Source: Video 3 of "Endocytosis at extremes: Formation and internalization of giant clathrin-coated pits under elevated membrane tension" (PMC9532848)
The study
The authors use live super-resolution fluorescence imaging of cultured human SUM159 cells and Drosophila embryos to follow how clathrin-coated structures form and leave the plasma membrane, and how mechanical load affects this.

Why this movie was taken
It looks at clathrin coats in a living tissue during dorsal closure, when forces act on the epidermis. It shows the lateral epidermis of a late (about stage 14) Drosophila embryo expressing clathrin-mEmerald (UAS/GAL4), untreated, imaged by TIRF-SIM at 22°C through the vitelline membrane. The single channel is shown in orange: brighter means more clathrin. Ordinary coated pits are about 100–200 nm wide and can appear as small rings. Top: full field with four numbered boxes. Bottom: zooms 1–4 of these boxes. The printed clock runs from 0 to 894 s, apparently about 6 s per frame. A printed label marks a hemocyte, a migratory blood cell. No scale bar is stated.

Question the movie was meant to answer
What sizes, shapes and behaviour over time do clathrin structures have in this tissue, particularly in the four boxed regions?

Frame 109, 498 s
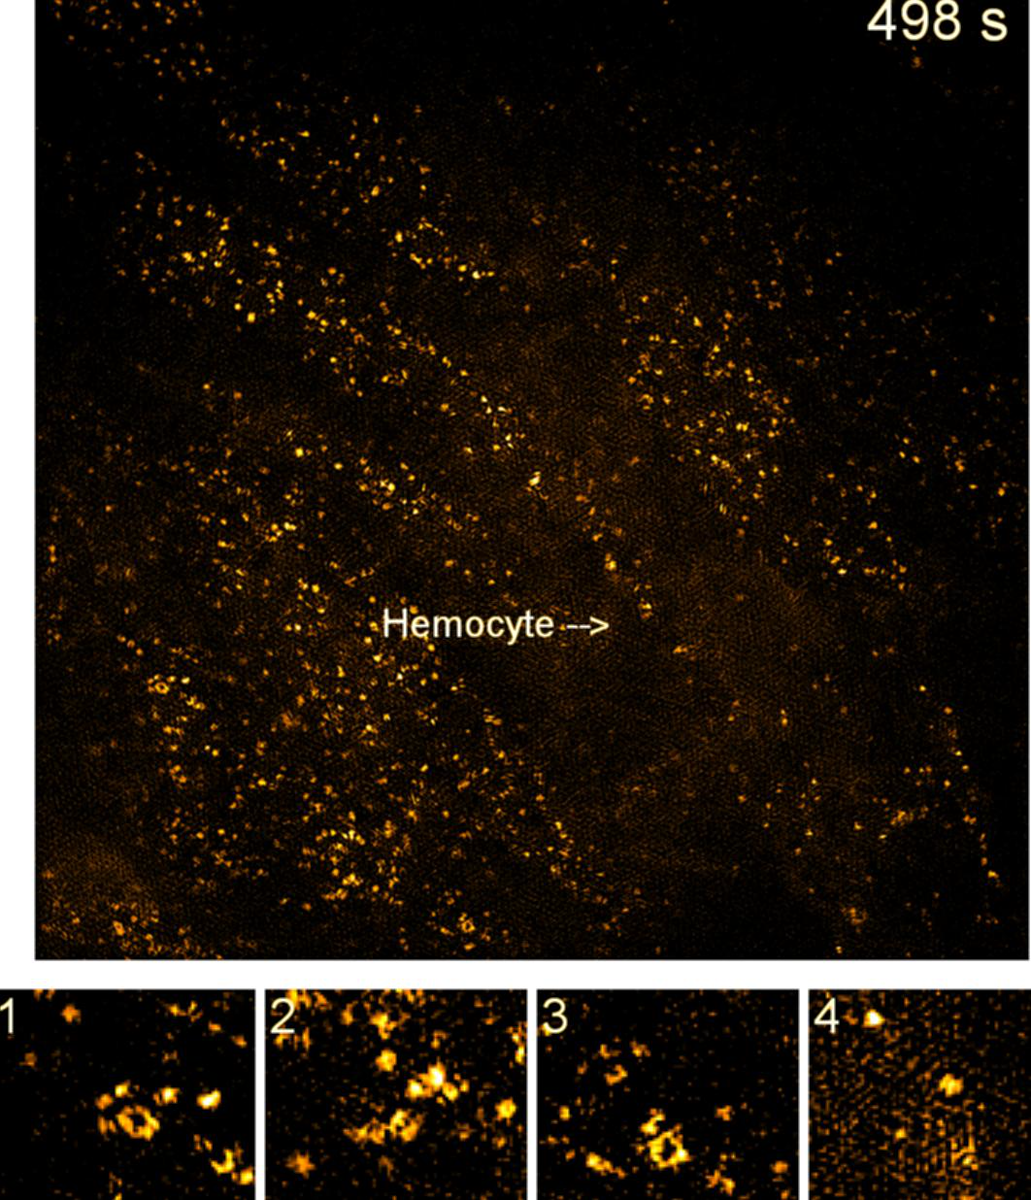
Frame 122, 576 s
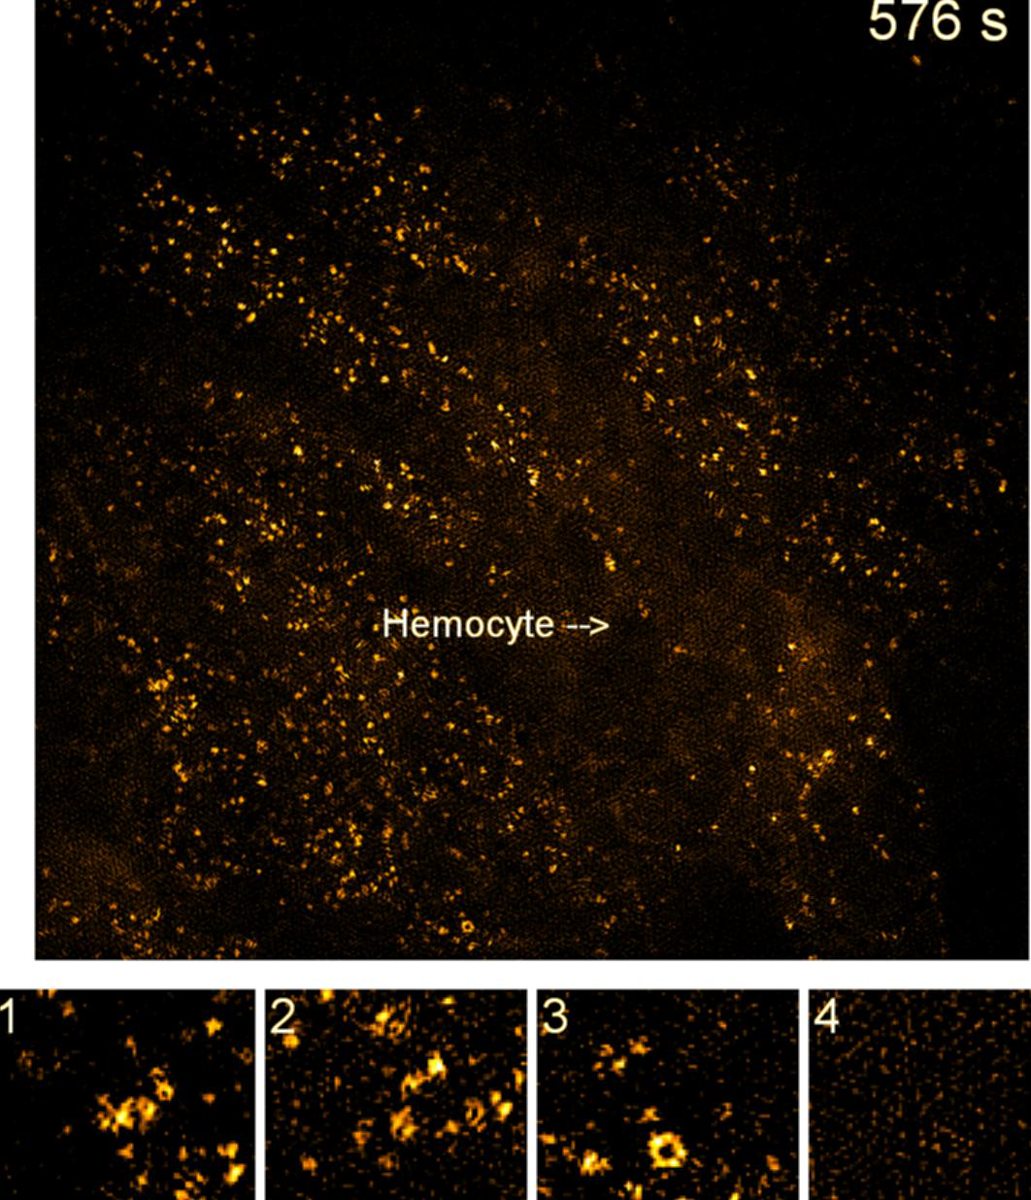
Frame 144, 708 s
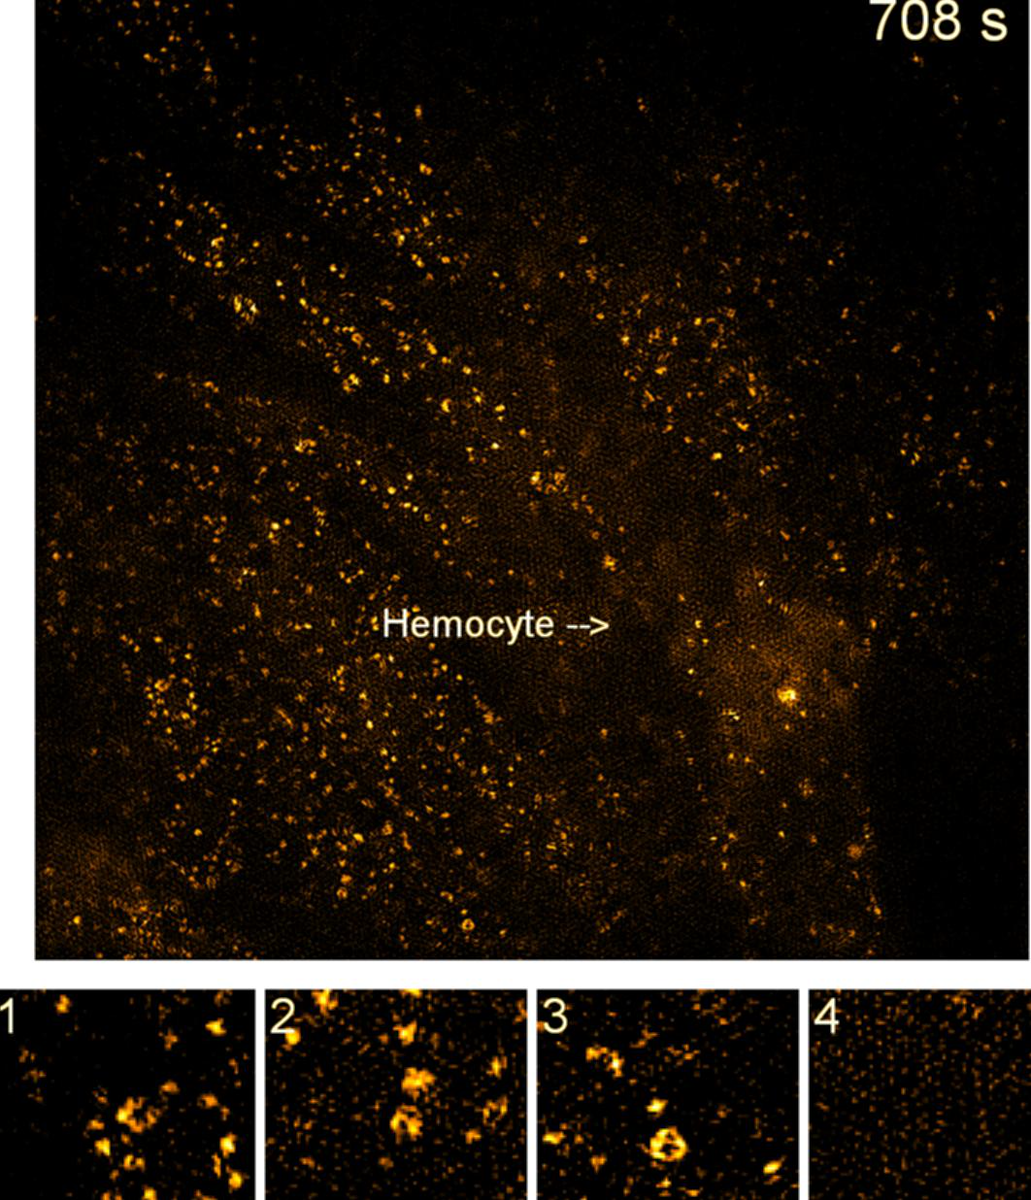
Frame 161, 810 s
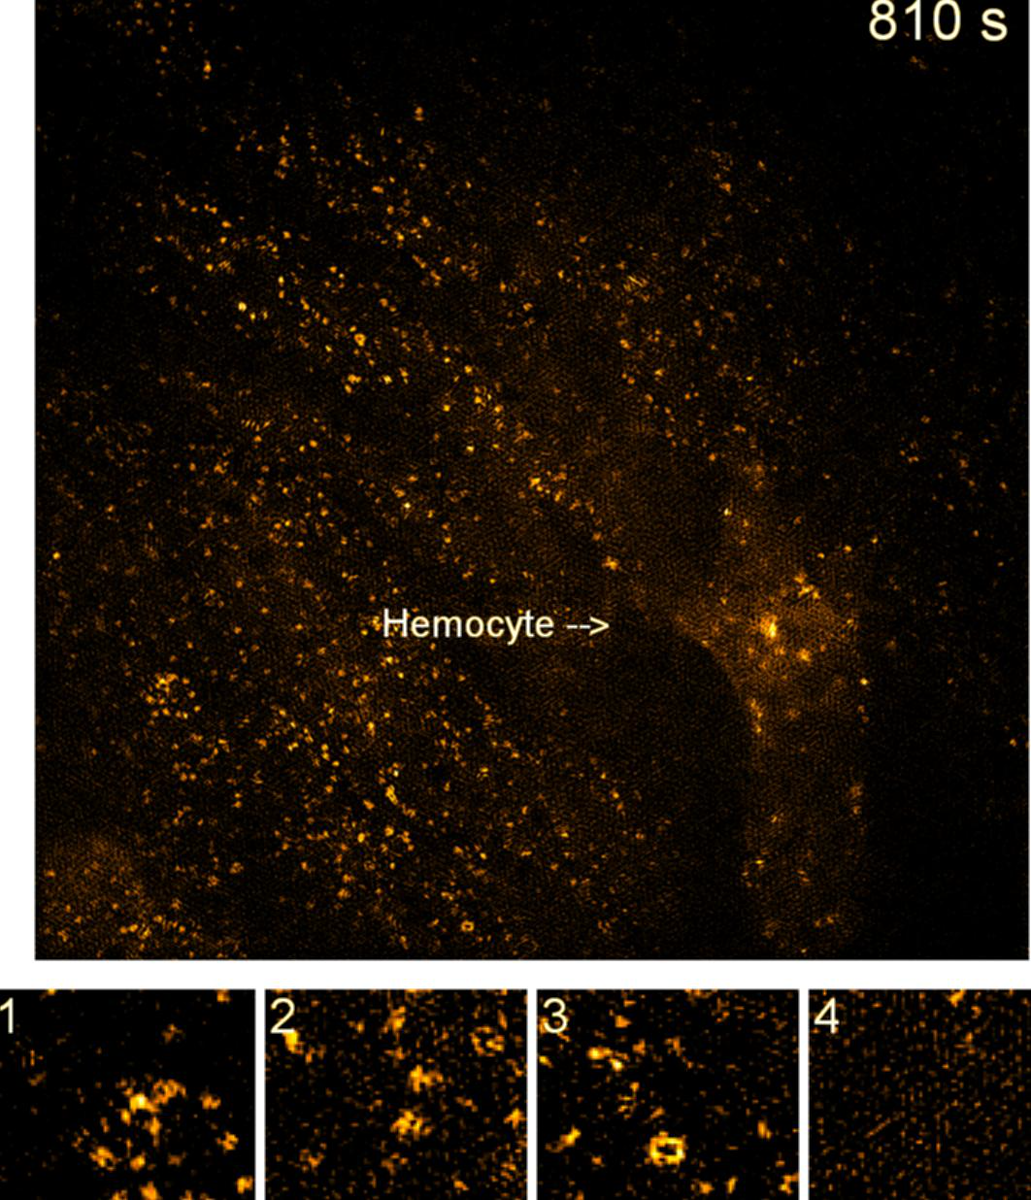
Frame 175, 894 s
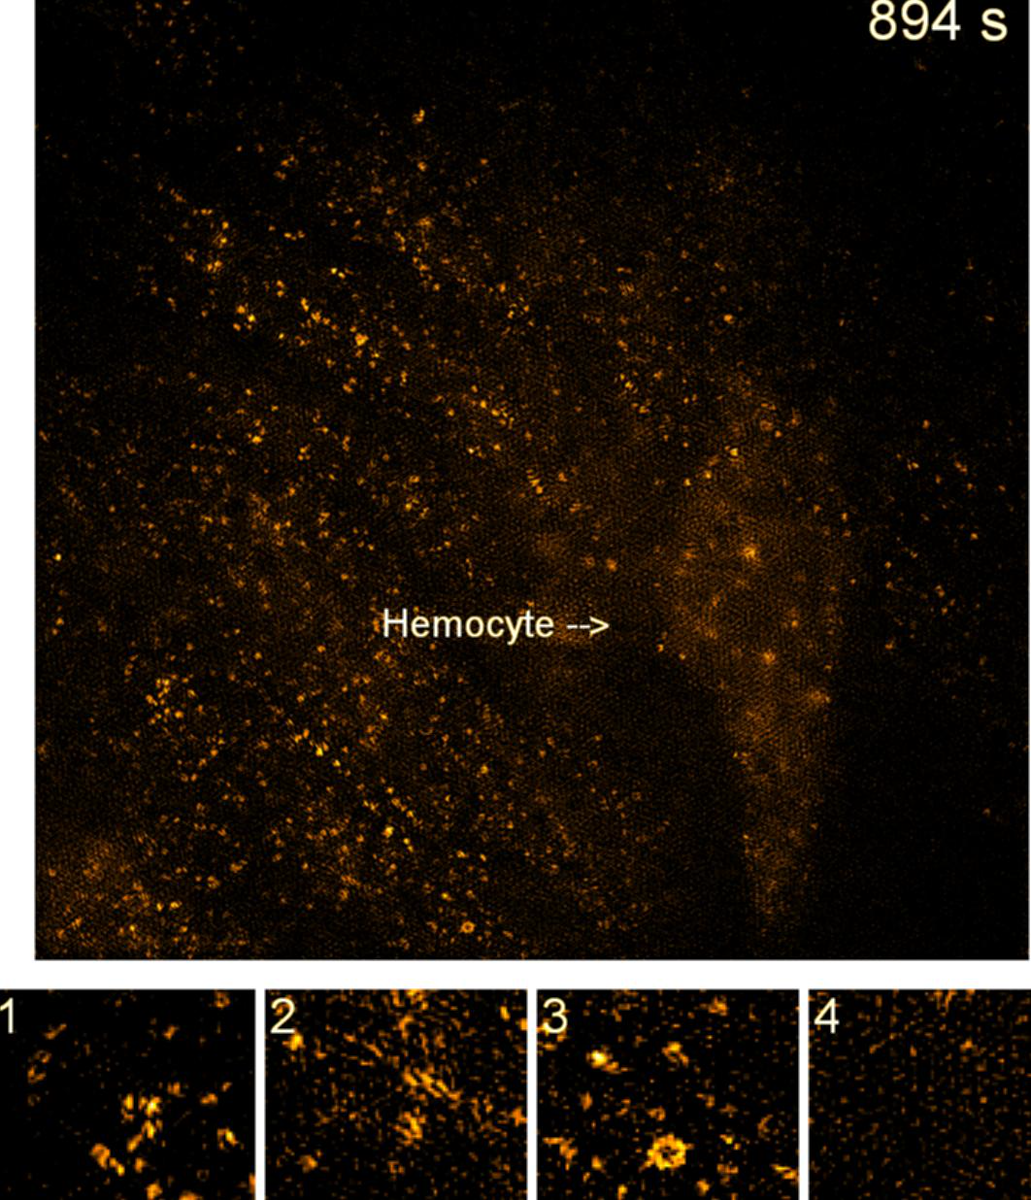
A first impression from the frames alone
The region 1 ring gives way to a wider rosette of separate small coats. Seen: the compact ring is recognisable until about 564 s. In close-up frames at about 684-744 s and again near 834 s, the site holds a roughly circular group of separate spots clearly wider than the original ring. Inference: either the large coat splits and its pieces spread, or the site is a nucleation hot spot where new pits form around the old coat's edge. The notes describe broken lumps but not the wider rosette. Pit production at the rim of a stalled coat would be a way for it to stay productive.

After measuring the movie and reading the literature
Giant clathrin ring breaks up without a rosette
One giant clathrin-coated pit in fly embryo skin keeps nearly the same ring size for about 13 minutes and then opens and weakens in place; the apparent wider circle of small coats around it consists mostly of neighbouring spots that were more numerous before the ring broke than after.

What could not be tested comes first: the video is display-scaled, so clathrin conservation cannot be measured, individual spots were not tracked, and the evidence concerns one ring.

Region 1 is one of four giant coated pits (GCPs) the authors chose in fly lateral epidermis. The first reader saw its ring last to about 564 s, then give way to a clearly wider circle of small coats, and suggested spreading pieces or new pits at the rim.

Only the breakup is supported. Between about 580 and 720 s many single frames look broken, but the ring is recognisable again in most frames at 726-774 s. One-minute averages show an arc at 780-834 s and fragments at 840-894 s. In 0 of 150 frames is the fitted radius 20 zoom pixels or more, although rosettes of 22-50 pixels planted in the same frames are always found. The fit does rise from 14 to 16 pixels in the last minute, a small widening that I cannot separate from loosening of the coat.

The wider circle is made largely of neighbours. Spots in the surround fall from 9.2 to 5.5 per frame, and they surround the ring in 53 of 94 frames before 564 s but 1 of 11 at 684-744 s and 0 of 11 at 834-894 s. Random angles would give 36.2, 3.1 and 2.5. So the late circles are no commoner than chance, meeting the reader's own refutation test. The early excess goes against pure chance and leaves room for a weak hot spot that pre-dates the breakup; yet other bright sites in the area are as crowded (50th-88th percentile). The upper-right spot holds its place throughout; a site below the ring is re-occupied from about 540 s.

Against my reading, disc signal falls while the surround rises slightly at 540-714 s; but the rest of the box rises too and the disc recovers. No clear outward track is seen. Region 3 keeps its closed ring at the end, so the late opening is probably real.

In Video S4, 2 of 2 GCPs are lost in place: signal within 0.4 um falls from 1108 to 34 and 771 to 201 by the 144 s window, without sustained gain at 0.4-0.9 um; the upper one shows a transient rise, 229 to 356.

The paper already reports and models GCP splitting and expects hot spots; plaques as pit-forming hubs are known in cultured cells. What is left is the late timing of one ring.

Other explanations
1. Pieces split off and spread well outward (~6%). For: disc 389 to 286 while annulus 424 to 471 from 540-594 to 660-714 s; final fit 16 px. Against: rest of box rises similarly (853 to 927), disc recovers to 399, no clear outward track in sector kymographs.
2. New pits nucleated at the rim as a late event (~6%). For: annulus denser than the rest of the box (8.1 vs 3.5 per 10,000 px2 at the start, 4.9 vs 2.6 at the end); site re-occupied below. Against: density is highest at the start; versus other bright lower-left sites the annulus is at the 50th-88th percentile. A hot spot pre-dating the breakup is not excluded: 53 of 94 early frames against 36.2 expected.
3. Focus, fading or SIM noise alone makes the late fragmentation (~25-30%). For: fading; region 3 dips at ~600-714 s too. Against: region 3 keeps a closed ring at 840-894 s.

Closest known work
PMC9532848 (opened), nearest: GCPs split into small fragments in embryos and swollen cells; the same kind of event as the late opening here, with no rosette or rim nucleation claimed. Left as new: only the late timing of one ring. PMC5511353 (opened, passages): flat plaques in cultured cells are actin-controlled hubs where pits form; resembles the hot-spot idea but not curved GCPs in tissue. PMC9576739 and PMC2731173 (abstract openings only): actin at edges of clathrin structures; pits versus plaques.

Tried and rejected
Full-image ring template gave no output; replaced by a local search. First full-panel control mis-centred; redone after registration, correlation 0.98. First radius search covered only 36 px in the data and 45 px in the control; redone at equal range with a free centre. Clathrin conservation between disc and annulus: inconclusive. Spot-by-spot tracking was not done; angle and radial sector kymographs were used instead.

